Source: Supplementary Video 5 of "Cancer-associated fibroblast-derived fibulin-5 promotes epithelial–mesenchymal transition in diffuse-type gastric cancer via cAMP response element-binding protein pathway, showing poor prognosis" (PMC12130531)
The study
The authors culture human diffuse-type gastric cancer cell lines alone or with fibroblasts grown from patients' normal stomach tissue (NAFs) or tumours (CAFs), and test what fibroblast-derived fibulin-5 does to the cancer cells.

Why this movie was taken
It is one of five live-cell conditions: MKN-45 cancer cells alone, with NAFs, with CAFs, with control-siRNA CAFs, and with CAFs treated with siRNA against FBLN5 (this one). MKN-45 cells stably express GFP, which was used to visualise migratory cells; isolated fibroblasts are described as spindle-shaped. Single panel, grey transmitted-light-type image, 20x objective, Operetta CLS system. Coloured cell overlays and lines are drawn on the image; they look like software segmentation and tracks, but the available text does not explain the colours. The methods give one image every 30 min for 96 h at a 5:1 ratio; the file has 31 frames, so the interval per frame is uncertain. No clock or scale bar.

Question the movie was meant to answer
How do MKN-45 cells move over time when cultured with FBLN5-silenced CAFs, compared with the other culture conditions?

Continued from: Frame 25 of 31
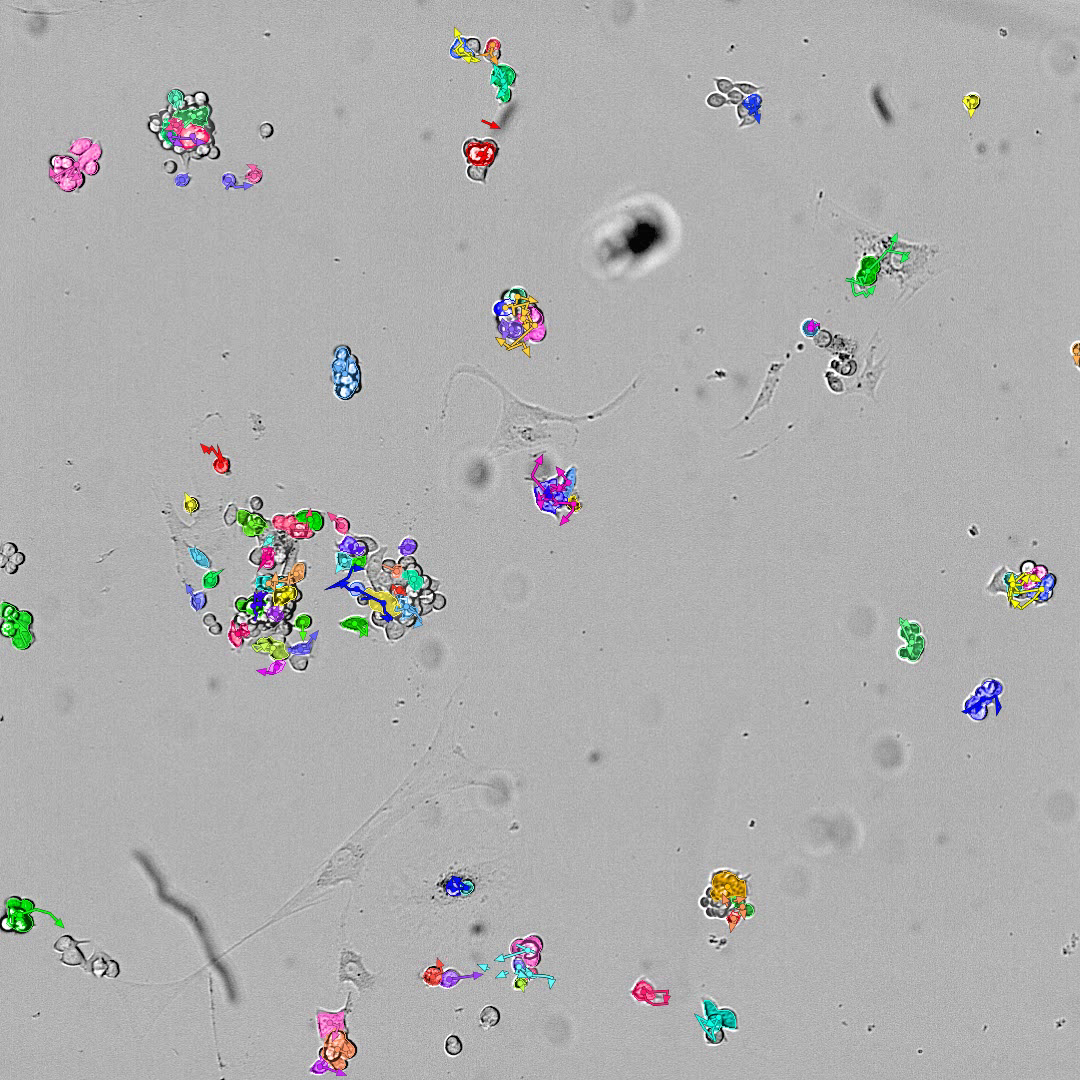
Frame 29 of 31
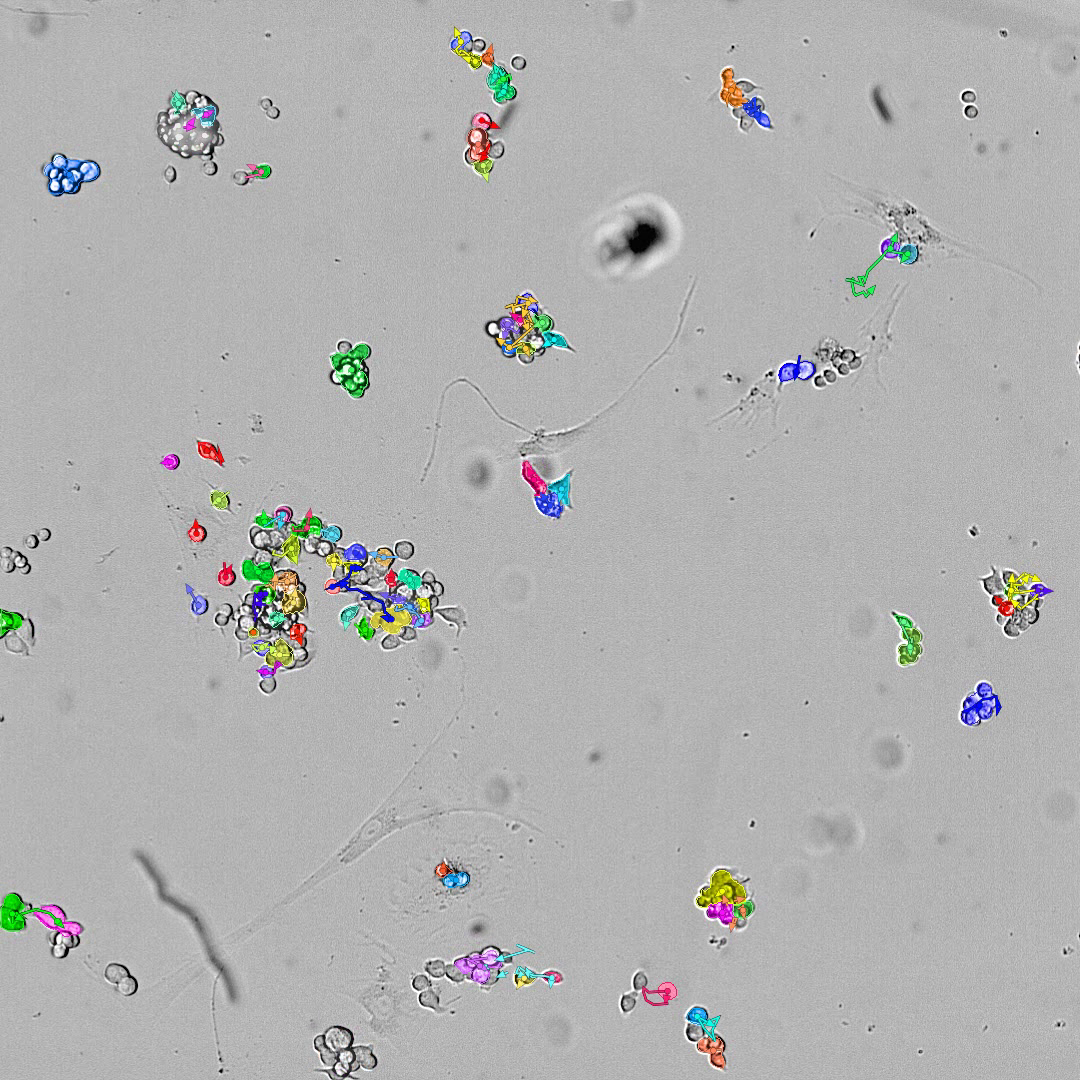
The central MKN-45 clusters reconnect by frame 27, as rounded and tapered cells link them along the top. Yet the outer singles stay dispersed among faint CAF processes: one rounded cell tapers from frame 27, and another, probably from the upper cluster, lies beside it by frame 26. Cell-cell adhesion may be holding the main mass together while weak CAF or matrix attachment retains those outside.

The central CAF draws its broad body into a slender spindle as one process lengthens. The neighbouring clump keeps its place, with pointed edge cells on and off, and at frame 29 it opens into distinct elongated cells, one reaching toward the CAF body. This repeats the brief elongation on the same side at frame 21. Tapered cells also edge clumps away from visible CAFs, however, so spreading needs no contact.

On the right-hand CAF, cancer cells shift with the body as it elongates. Near the bottom, an angular clump rounds up as its neighbouring CAF spreads away. Two solitary cells become pairs by frame 28, further supporting division.

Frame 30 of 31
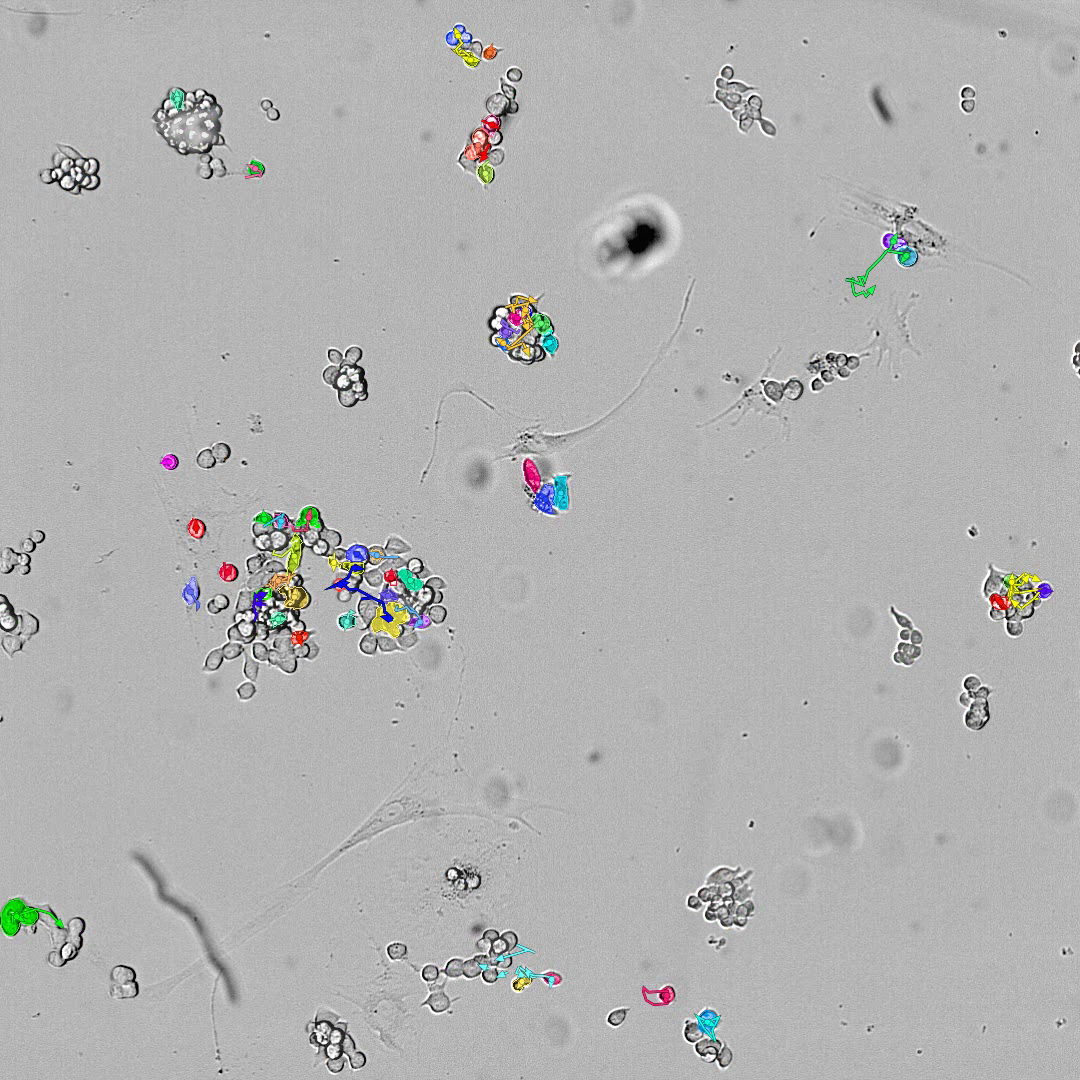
The MKN-45 cells keep switching between spreading and rounding while their clumps exchange members. Along the lower outer edge of the left central cluster, rounded and tapered cells now fan outward, whereas the tapered cells projecting from the right cluster are drawn in or rounded. Just outside, two singles are replaced by one rounded pair, either because they met or because one divided and the other left.

Near the top, several cells leave one clump and connect to its neighbour with no CAF visible beside them, and a tapered cell on the isolated clump above the central CAF rounds up. Adhesion to substrate and to neighbours therefore probably stays weak and reversible even without contact.

The right-hand CAFs retract and reshape their processes, and a cancer-cell pair shifts with one of them, again compatible with carrying. Beside the central CAF, the clump keeps its elongated cells, supporting the spreading seen at frame 29. Many overlays vanish although their cells remain, so lost tracks do not mean cell loss.

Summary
MKN-45 cells here grow as weakly attached clumps, held by neighbours and intermittently gripping substrate or FBLN5-siRNA CAFs, while the CAFs travel by extending, contracting and releasing their rears. In frame 1 the cancer cells are mostly singles and small clumps. By frames 5–9 clumps gain cells, probably largely by division, and those beside the central CAFs loosen. They gather around frame 13, loosen as CAFs leave by frame 17, consolidate by frame 21, partly separate by frame 25 and reconnect by frame 27. By frame 30 the two central clusters form a large linked mass with outlying singles, while isolated clumps are larger but near their starting places. CAFs keep reshaping throughout, so silencing did not abolish their adhesion or contractility. Absolute times are uncertain: frame 31 repeats frame 30, so the 30 distinct images span 14.5 h at 30 min each, or 96 h at about 3.3 h each. One isolated clump grows from two or three visible cells to about ten, roughly two doublings if by division alone, which fits the longer span far better.

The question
This movie answers it partly. With FBLN5-silenced CAFs, most MKN-45 cells move locally: they jostle within clumps, spread and round up, and sometimes leave or rejoin, with little sustained travel. Frames 1, 9, 17 and 30 show this best, because isolated clumps enlarge almost in place. Exceptions include a bottom clump that sheds and regains a cell (frames 8–10), scattering and regrouping near the lower right (frames 18–25), outlying singles beside the central group (frames 23–30) and cells shifting with the right-hand CAFs. The comparison is not settled. In the companion recordings, MKN-45 cells alone also enlarge as clumps in place, whereas the control-siRNA CAF field ends with more singles scattered between clumps. That field starts with more cancer cells, however, and each condition is one field; knockdown is not measured here, and tracks end or change identity. The difference is in the direction expected if fibulin-5 aids dispersal, but it is not a test.

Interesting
First, cancer cells on the right-hand CAFs shift as those CAFs reshape (frames 5–30). CAFs may carry them, inflating apparent migration. I am moderately sure they move together, less sure they are passive. Dual-labelled tracking, with cancer-cell actomyosin selectively inhibited, would separate carrying from crawling.

Second, cells of the clump beside the central CAF repeatedly taper and round up: one beside a CAF process tip at frame 7, one on the CAF-facing edge at frame 21, and elongated cells again at frames 29–30. Contact may trigger brief gripping rather than lasting spreading, but elongation also occurs away from CAFs and in the recording of MKN-45 cells alone, so confidence is low. Fibronectin and fibulin-5 imaging, integrin blockade and replicate contact timing could test this.

Third, CAFs leave process fragments behind: a tail breaks up by frame 17, and a piece below the right-hand CAFs remains, fading, through frame 30. These could be adhesive membrane or matrix tracks. I am fairly sure of the remnants, but have not seen cancer cells use them. Membrane and matrix labelling, followed by tracking of cells that meet them, would test it.

